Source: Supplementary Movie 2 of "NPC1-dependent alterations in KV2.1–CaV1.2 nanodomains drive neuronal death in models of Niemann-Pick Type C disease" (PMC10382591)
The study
The authors use models of Niemann-Pick type C disease, in which the lysosomal cholesterol transporter NPC1 fails, to study ion channels and calcium at contacts between endoplasmic reticulum (ER) and plasma membrane in neurons.

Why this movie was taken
It compares spontaneous calcium activity in live cultured cortical neurons (mouse by the methods; 14-16 days in vitro) expressing GCaMP3-Kv2.1P4O4W, a calcium sensor fused to a non-conducting KV2.1 channel, brighter when calcium rises near it. TIRF microscopy images close to the plasma membrane. Four panels, left to right: CTL (control); U18 (NPC1 inhibitor U18666A); U18 + CCAD (peptide that uncouples KV2.1 from the calcium channel CaV1.2); U18 + FFAT (peptide that uncouples KV2.1 from the ER proteins VAPA/B). Colours appear to be an intensity scale, dark to bright; no key is given, and whether panels share one scale is not stated. Frames are 0.1 s apart; printed clock 0 to 30 sec. Scale bars 10 µm.

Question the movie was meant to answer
Does spontaneous calcium activity near KV2.1 differ between these four conditions, and how?

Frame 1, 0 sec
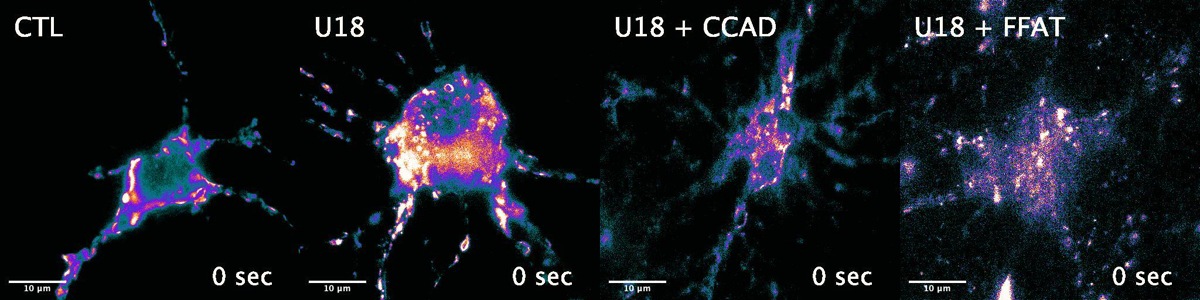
Kv2.1 normally gathers in clusters on the neuron's soma and proximal dendrites, where its phosphorylated FFAT motif binds VAPA/B in the ER and holds the ER against the plasma membrane. From other work, these clusters also recruit CaV1.2, so L-type calcium entry is concentrated there, close to ER calcium stores. The sensor is fused to a channel that passes no potassium but can still cluster, so GCaMP3 reports calcium right at these sites. U18666A blocks NPC1 and traps cholesterol in lysosomes; the experiment asks whether this alters local calcium activity, and whether that depends on Kv2.1's links to CaV1.2 (CCAD) or VAPs (FFAT).

At the start, the control neuron holds sensor in patches along the soma edge and proximal dendrites, around a dim centre. The U18 neuron has intense patches on one flank and down its dendrites, small rings that may be sensor-bearing vesicles or membrane folds, and a broad haze across the soma. The CCAD neuron keeps patches on its soma and main dendrite, while the FFAT neuron looks grainier and more diffuse, as loss of VAP tethering might produce. One frame cannot separate calcium from sensor abundance or membrane contact with the glass, so activity must be judged from flicker over time.

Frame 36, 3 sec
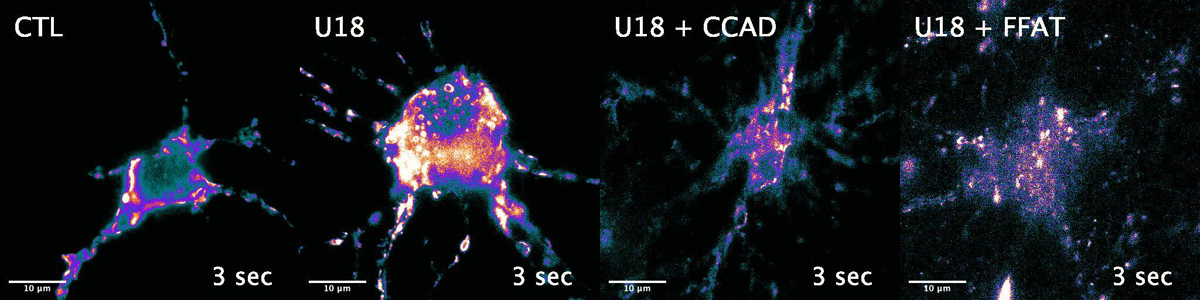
Both the U18-treated and the control neuron fire brief calcium transients that reach soma and dendrites together. In the U18 neuron a small one starts near 0.9 sec. Within one 0.1 sec frame calcium rises on both soma flanks, around the rings and along the dendrites, most clearly on the flank opposite the brightest patches, and it largely falls back within half a second. The control neuron then brightens along its soma edge and dendrites in two steps, at 2.5 and 2.7-2.8 sec, and is at rest again by about 3.4 sec. At 3.5 sec the U18 neuron begins to rise once more, again everywhere at once. Patches and rings hold their positions, so GCaMP3 is probably reporting calcium, not sensor moving in the membrane. The mid-soma haze changes least.

Such simultaneous onset suggests a brief depolarization, probably one or a few action potentials, opening calcium channels at many sites, perhaps amplified by ER release. In cultured hippocampal neurons this kind of sensor shows cell-wide spikes with spontaneous action potentials, as well as separate sparks confined to single clusters (PMC6839919). No clear single-cluster spark appears here, and the movie does not record voltage.

The CCAD and FFAT neurons show only grainy fluctuation. Three seconds is too short to call them inactive.

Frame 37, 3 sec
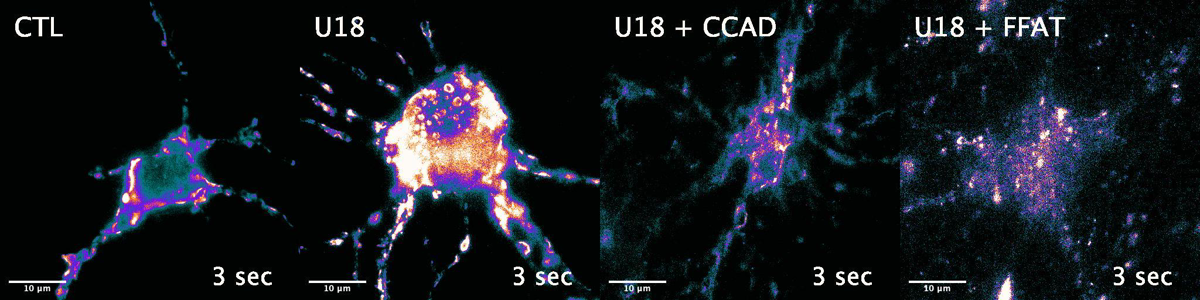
The calcium rise in the U18 neuron deepens over its whole imaged surface within 0.1 sec. Both soma flanks climb together, with the patchy flank filling in almost completely, and the branched dendrite, the finer processes and the dim region holding the rings all rise with them. The rings keep their places and outlines, so calcium still explains this better than sensor movement or a change in contact with the glass. The middle band of the soma gains least so far, and clipping in the brightest patches hides any further increase there.

Processes on opposite sides of the cell, some 40 to 50 µm apart, brighten in the same frames. A depolarization opening many CaV1.2 channels fits that well, probably with ER release adding to it. A wave of ER release starting at one site would have to cross that distance within about a tenth of a second, which is faster than such waves usually travel, so it is a poor explanation for the onset.

The control neuron is finishing the decay of its own smaller transient, and the CCAD and FFAT neurons show no rise.

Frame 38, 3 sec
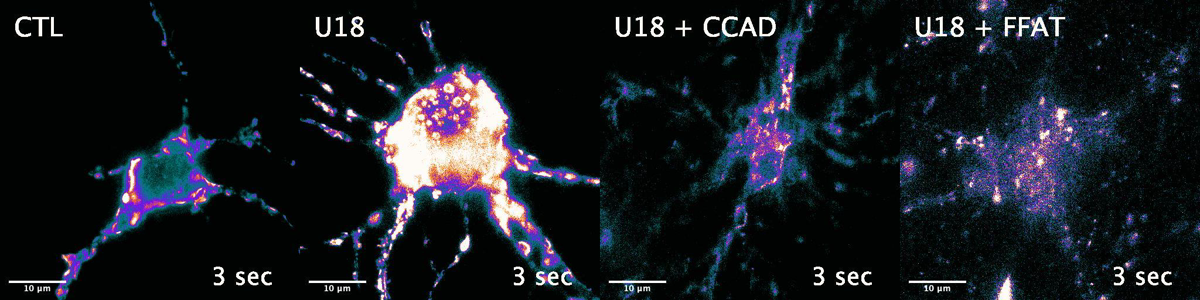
The U18 neuron's calcium rise is still building, and the middle of the soma now makes its largest gain. The band between the two flanks, which had climbed only a little in the first two tenths of a second, jumps close to the top of the scale and merges with both flanks, while the proximal dendrite and its branch approach their peak. The band began to rise together with the rest of the cell but grew more slowly. That delay could reflect calcium spreading from clustered channels to sparser sensor, ER release joining the initial entry, or simply GCaMP3's slow response as calcium accumulates.

The membrane around the rings also brightens strongly from its dim start, so this region takes part fully and probably just holds less sensor or sits farther from the glass. Rings and patches keep their positions, so calcium remains the better explanation than sensor movement.

The control neuron is almost back at rest after its earlier transient. The CCAD neuron stays steady and the FFAT neuron shows only grainy fluctuation.

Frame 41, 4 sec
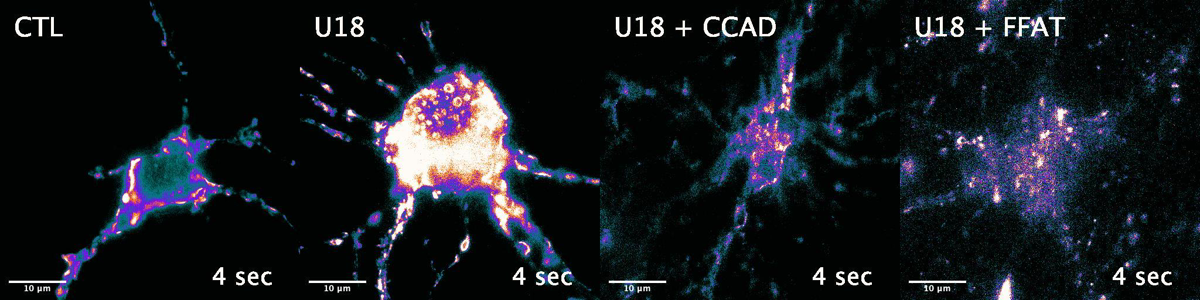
The U18 neuron's dendrites are now starting to clear their calcium while its soma stays near the peak. Over about 0.3 sec, the thick proximal dendrite and its branch dim steadily, and a swelling on a thin process falls from clipped brightness to a visibly dimmer core. The finer processes on the other side fade too. The mid-soma band, by contrast, brightens slightly further and then levels off, with only the edge of one flank beginning to dip.

This order fits geometry: thin processes have more membrane per volume, so plasma membrane pumps and Na⁺/Ca²⁺ exchange can probably empty them faster. Continued ER release or channel opening in the soma could also prolong its signal, and clipping may hide an early decline there. Structures dim in place, which again favours calcium over sensor movement.

The control neuron is now at rest, and the CCAD and FFAT neurons still show no event.

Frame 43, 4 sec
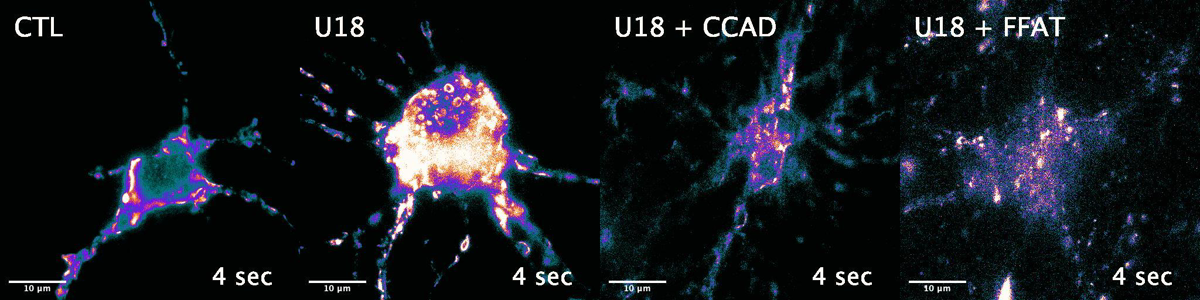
The U18 neuron's soma has now joined its dendrites in clearing calcium, and recovery starts at its margins. Over about 0.2 sec, the flank above the branched dendrite breaks from a nearly uniform clipped signal into separate bright patches, and the soma edge between the dendrites and the border around the rings dim too. The middle band loses less and the opposite flank stays mostly clipped, so any early fall there is hidden. The proximal branch keeps fading.

Entry has probably slowed enough for plasma membrane pumps, Na⁺/Ca²⁺ exchange and ER uptake by SERCA to win. The mid-soma rose late and is falling late, which fits calcium spreading inward and lingering away from the edges, though lingering ER release could do the same. GCaMP3 also releases calcium slowly, so the true fall is probably faster. Patches and rings reappear in place, again arguing against sensor movement.

The other three neurons show no comparable change.

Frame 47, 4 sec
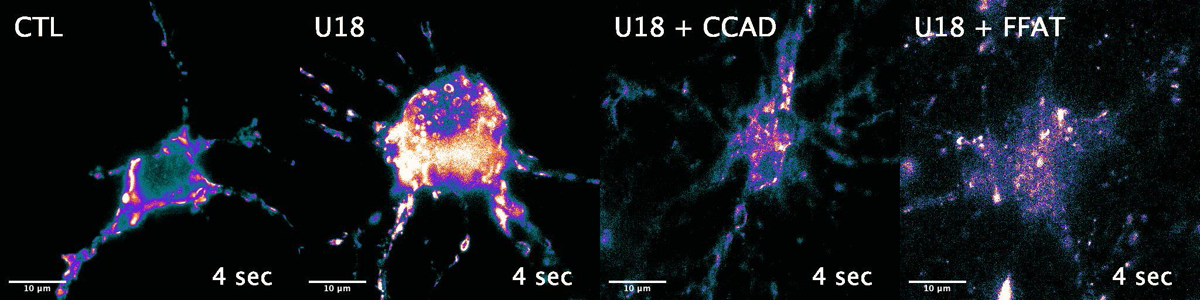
The U18 neuron keeps removing calcium, and over about 0.4 sec no fresh flare interrupts the decline. The mid-soma band now fades clearly, its brightest zone shrinking toward the centre and the patchy flank. That flank is also coming out of clipping: where it meets the ring region, separate rounded patches emerge from what was continuous signal. The outer part of the branched dendrite comes nearly back to its starting level, while its thicker base still has some way to fall.

The smooth decline suggests that channel opening and any ER release have largely subsided, leaving pumps, exchangers and SERCA to restore resting calcium, with GCaMP3's slow unbinding stretching the fall. My earlier reading that calcium lingers away from the edges needs caution, because an even decline across unevenly distributed sensor would also make the bright zone shrink inward. The re-emerging patches probably mark dense Kv2.1 clusters, though they could also hold higher local calcium.

The control, CCAD and FFAT neurons show no event in this interval.

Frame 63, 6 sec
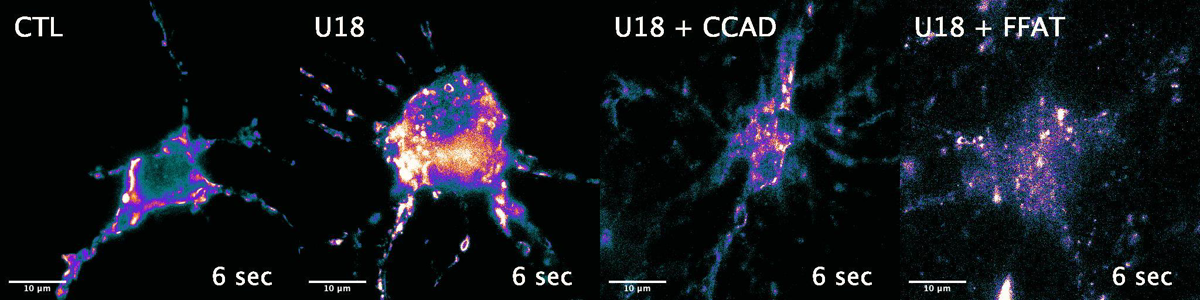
The U18 neuron is still returning toward rest, but calcium now falls more slowly. Most of the dimming comes early in this interval of about 1.6 sec, when the flank above the branched dendrite fades between its patches and the membrane around the rings darkens. After that, the mid-soma band only creeps down, and the proximal branch settles near its starting level.

A slowing tail is expected, because pumps and exchangers work less fast as calcium drops, and calcium-binding proteins keep returning what they hold. A small leak through channels or ER release could also sustain the band. Its remaining brightness need not all be calcium, since this soma already had a broad haze before the event. The patches and rings that stay bright in place probably mark dense sensor, though the most intense flank remains partly clipped.

No new transient appears in any neuron. The FFAT neuron has been fading steadily since the start, and sensor-bearing debris beside it fades too, so bleaching or focus drift explains this better than falling calcium. So far the U18 neuron has had one small and one large event and the control one small event, too few to establish a treatment effect.

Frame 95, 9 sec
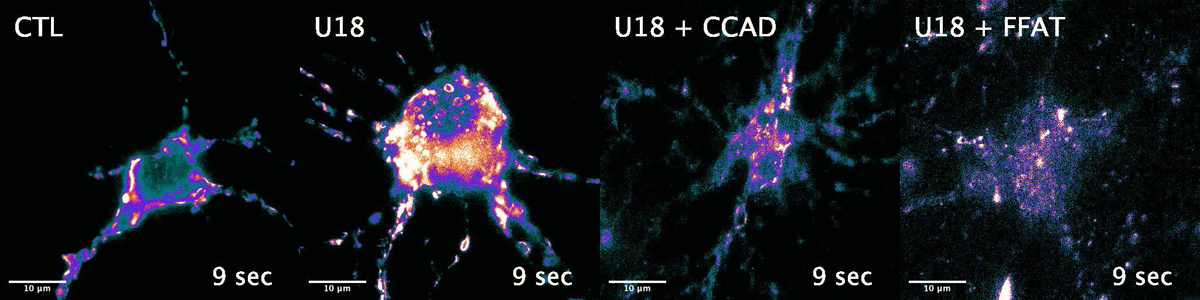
The U18 neuron becomes active again, first weakly and then strongly. At 7.2 sec a small transient lifts both soma flanks, the ring region and the dendrites in the same 0.1 sec frame and mostly subsides within about half a second. At 9.4 sec calcium starts to rise everywhere again, and more steeply: the flank opposite the densest patches brightens most visibly, the patchy flank fills in, the branched dendrite rises, and the middle band gains only a little. A small transient followed about two seconds later by a larger one resembles the opening sequence.

Because soma and dendrites rise together each time, a depolarization is again the likelier start, perhaps fewer action potentials in the small event and more in the large one. The flank that stands out probably responds most because it holds more sensor or more clustered CaV1.2, since it does not rise ahead of the rest at this frame rate.

Between the two events the mid-soma band hardly falls further, so much of its remaining signal is probably resting sensor haze. The rings stay in place.

The control and CCAD neurons show only flicker, and the FFAT neuron only its slow fading.

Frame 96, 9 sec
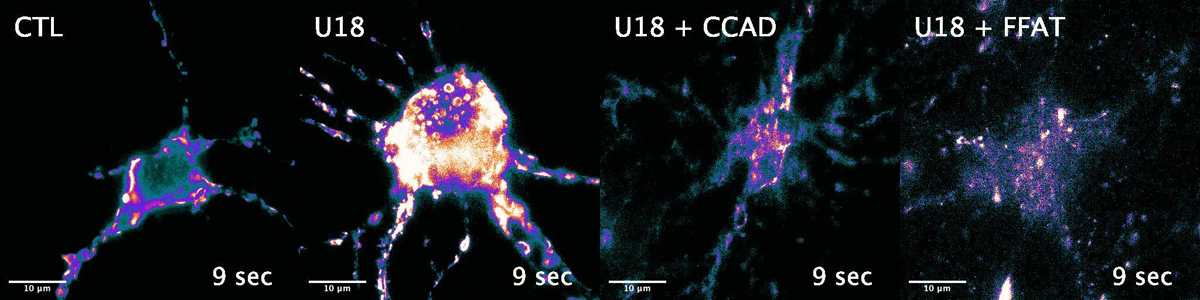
The U18 neuron's second large activation grows within 0.1 sec into a strong response across its imaged soma and dendrites, much as the first did about six seconds earlier. Both flanks merge their separate patches into nearly continuous signal, the middle band climbs toward the top of the scale, and the branched dendrite fills in, including a side branch that was only weakly active. The membrane between the rings gains strongly from its dim start, while rings and patches hold position, so calcium again explains the rise better than sensor movement.

The repeated pattern probably reflects a fixed arrangement of channels and sensor. Soma and dendrites rising together favours a recurring depolarization that opens CaV1.2 at many sites, with ER release possibly amplifying it; synaptic drive from the network could supply the trigger. The middle band again gains more slowly than the flanks, though sparser sensor there could exaggerate that delay.

The control, CCAD and FFAT neurons show no rise at this moment.

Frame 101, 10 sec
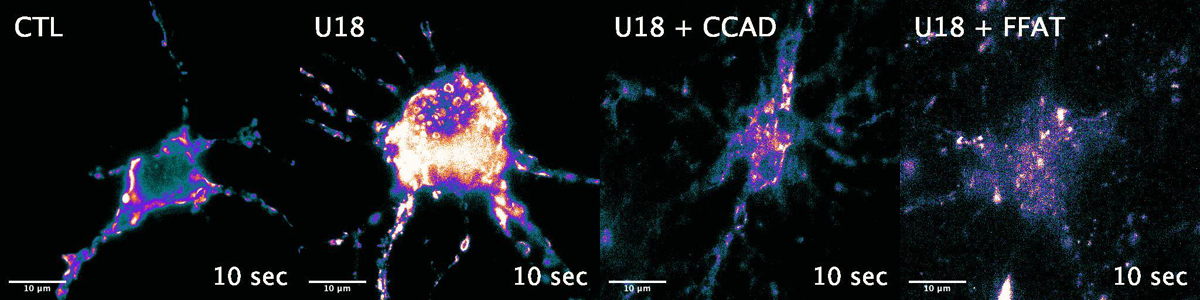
The U18 neuron's second large event passes its peak in the same order as the first, with the dendrites turning to clearance slightly before the middle of the soma. The branched dendrite and its side branch gain a little more for 0.1 sec, then dim steadily over about 0.4 sec, and the swelling on a thin process drops from clipped brightness to a rim around a darker core. The mid-soma band nearly reaches clipping, holds there for a few tenths of a second after the dendrites have started to fall, then just begins to dip at its edge near the dendrite.

Because the order repeats, it probably reflects the cell's structure: thin processes extrude calcium faster, while the larger soma may receive calcium spreading inward or from ER release after entry at the membrane has slowed. The dendrites' prompt fall suggests that the triggering entry was brief, although the movie does not show voltage. The clipped flanks could hide their own decline.

The control, CCAD and FFAT neurons show no event here.

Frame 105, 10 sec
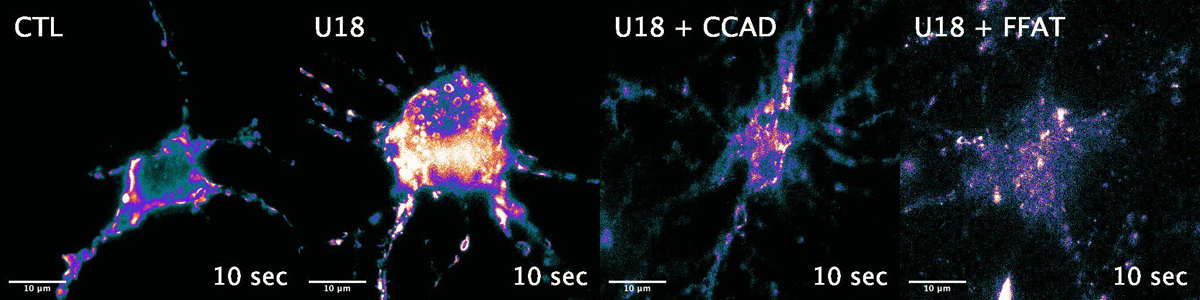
The U18 neuron's soma now clears its second large calcium load, again following its dendrites, with a steady fall over about 0.4 sec. The flank above the branched dendrite loses its continuous signal first and resolves into separate patches. The membrane around the rings and the soma edge between the dendrites darken as well, while the middle band contracts more gradually and keeps a bright core. The branched dendrite falls most of the remaining way to its starting level. The densest flank is still partly clipped, but rounded patches are emerging where it meets the ring region.

This recovery closely matches the first, so each event probably ends the same way: entry stops and pumps, exchangers and SERCA take over, with GCaMP3 unbinding stretching the fall. The lasting bright core could mean slower clearance in the soma interior, but resting sensor haze there would leave a similar core. Prolonged ER release is not excluded, though no new flare interrupts the decline.

The control, CCAD and FFAT neurons show only flicker.

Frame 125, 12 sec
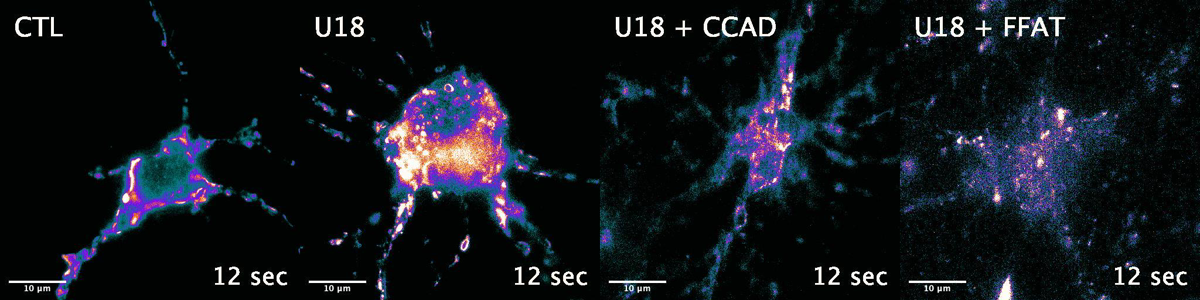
The U18 neuron is finishing its second recovery: calcium falls quickly for most of the first second, then much more slowly, as after the first event. The flank above the branched dendrite separates into patches and the membrane between the rings darkens early. After about 11.5 sec, the dendrites barely change, and the mid-soma band drifts down only slightly. Pumps and exchangers probably slow as calcium nears rest, while the band's remaining brightness is likely largely resting sensor haze, although a small sustained leak would look similar.

The rings dim in place along with the membrane around them, and even the largest, whose rim stays bright, had risen and fallen with the event. GCaMP3 on these rings therefore probably senses the same cytosolic calcium, which fits membrane folds or vesicles carrying the sensor on their cytosolic face. Fading haze around them could contribute to that dimming.

No new transient follows. The CCAD neuron's soma grows slightly brighter over this interval, with no sharp rise, and the FFAT neuron continues its slow fade. Neither neuron has shown a transient after 12 seconds, whereas the control has shown one small event.

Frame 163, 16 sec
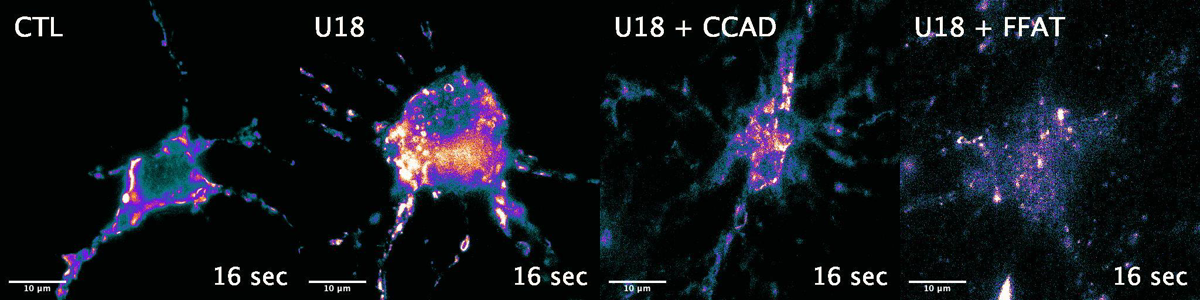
The U18 neuron stays quiet for about four seconds. Neither the soma nor the dendrites show a rise. The two large events began about six seconds apart, so a regular rhythm would have brought a third near 15 sec. Its absence suggests irregular triggering, such as sporadic synaptic drive, more than a strict pacemaker, although two large events are few to judge from.

The mid-soma band still fades slightly, with its bright core shrinking, while the patches and rings keep their places. The last of the calcium is probably being cleared slowly; photobleaching could contribute. What remains is probably mostly resting sensor signal.

The control neuron shows no event. The CCAD neuron's soma goes on brightening slowly, with no sharp rise, and its main dendrite does not clearly follow. That could be a gradual calcium rise or a small change in how the soma sits on the glass. The FFAT neuron has now lost close to a third of its starting signal on the display scale. Debris beside it fades as well, so bleaching or focus drift is more likely than falling calcium.

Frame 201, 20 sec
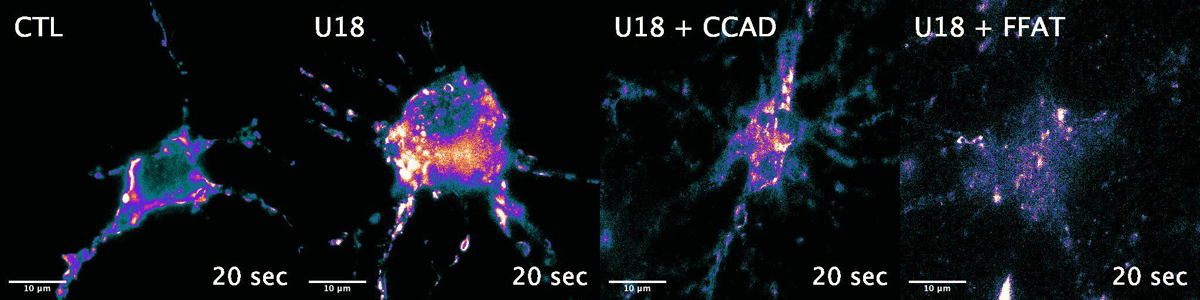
The U18 neuron breaks its quiet spell with two small transients in quick succession, peaking at about 17.3 and 18.1 sec. Both lift soma and dendrites together: the flank above the branched dendrite and the dendrite itself brighten most clearly, the ring region and the patchy flank rise too, and the mid-soma band gains only slightly. The first is at least as strong as the second, each starts within a frame or two, and the signal is nearly back to its earlier level by about 18.7 sec.

The joint rise of soma and dendrites again suggests brief depolarizations, perhaps single or few action potentials, and a pair 0.8 sec apart fits a short spell of synaptic drive. The flank that stands out each time probably holds dense sensor, or more clustered CaV1.2, so that the same event is easiest to see there. The two earlier small transients were followed by large ones about two to two and a half seconds later, but none has come by 20 sec, so a small event does not by itself commit the cell to a larger one.

The control and CCAD neurons show no transient, and the FFAT neuron continues to fade without one.

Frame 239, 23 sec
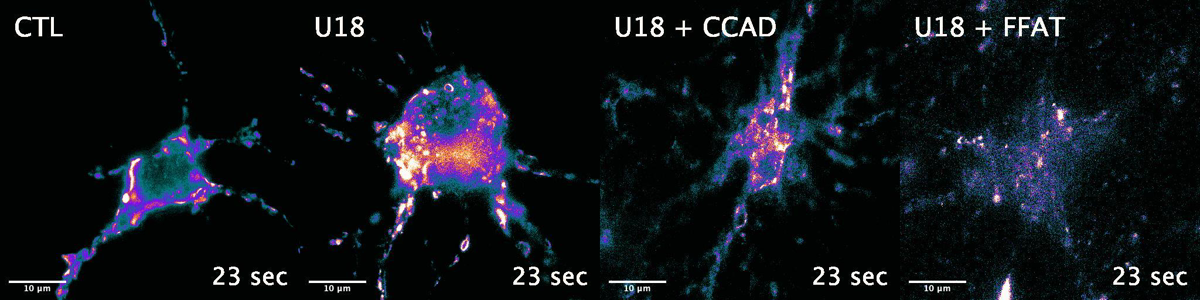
The U18 neuron stays quiet for about four seconds, so its latest pair of small transients ended without a larger event. The two earlier small transients were followed by large rises within about two and a half seconds. This time more than five seconds have passed with no rise in soma or dendrites. The small and large events may therefore be separate responses to a varying trigger, such as weaker and stronger network input. Alternatively, a large event may need enough releasable ER calcium to amplify the entry. Neither is measured here.

The mid-soma band and the flank patches fade only slightly, and the rings and dense clusters hold their places. That small loss could be residual calcium clearance or photobleaching, and most of the remaining signal is probably resting sensor.

The control neuron has no clear event. The CCAD neuron's soma is a little brighter than at 16 sec, still without any sharp rise. The FFAT neuron's haze and many of its bright spots keep fading, as does debris beside it, so the loss looks optical and not like a calcium event.

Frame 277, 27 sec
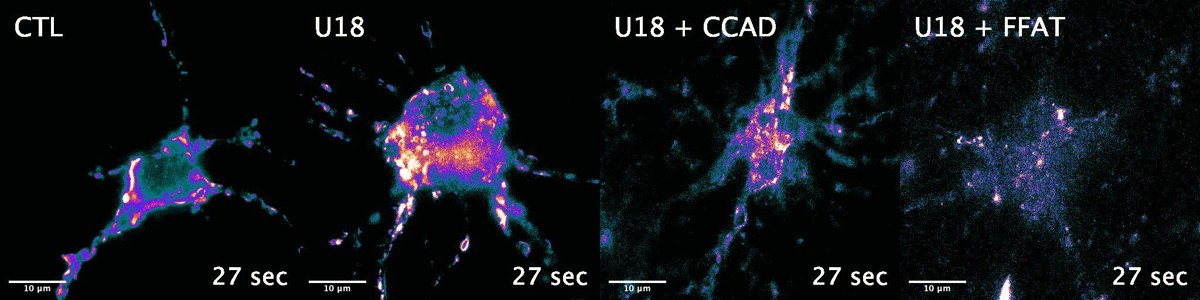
The control neuron fires a second cell-wide calcium transient near 24.1 sec. Its soma edge, the patches at the dendrite bases and the dendrites brighten within one 0.1 sec frame and return to rest in about half a second, so this looks like a weaker version of its event near 2.8 sec. A single action potential or a short synaptic depolarization would fit. Spontaneous calcium entry near Kv2.1 is therefore not unique to NPC1 block.

The U18 neuron is silent over these four seconds, about nine seconds after its last small transient and 18 after the start of its last large one. Its activity comes in irregular episodes, which fits an occasional trigger such as network input better than a steady calcium leak through CaV1.2.

The CCAD and FFAT neurons show no transient. The FFAT neuron's soma and bright spots are still fading in place. Although its signal is dim and grainy, averaging over the whole cell would reveal a rise like the control's or like the U18 neuron's small events. Sparks confined to single clusters could still be missed in both neurons.

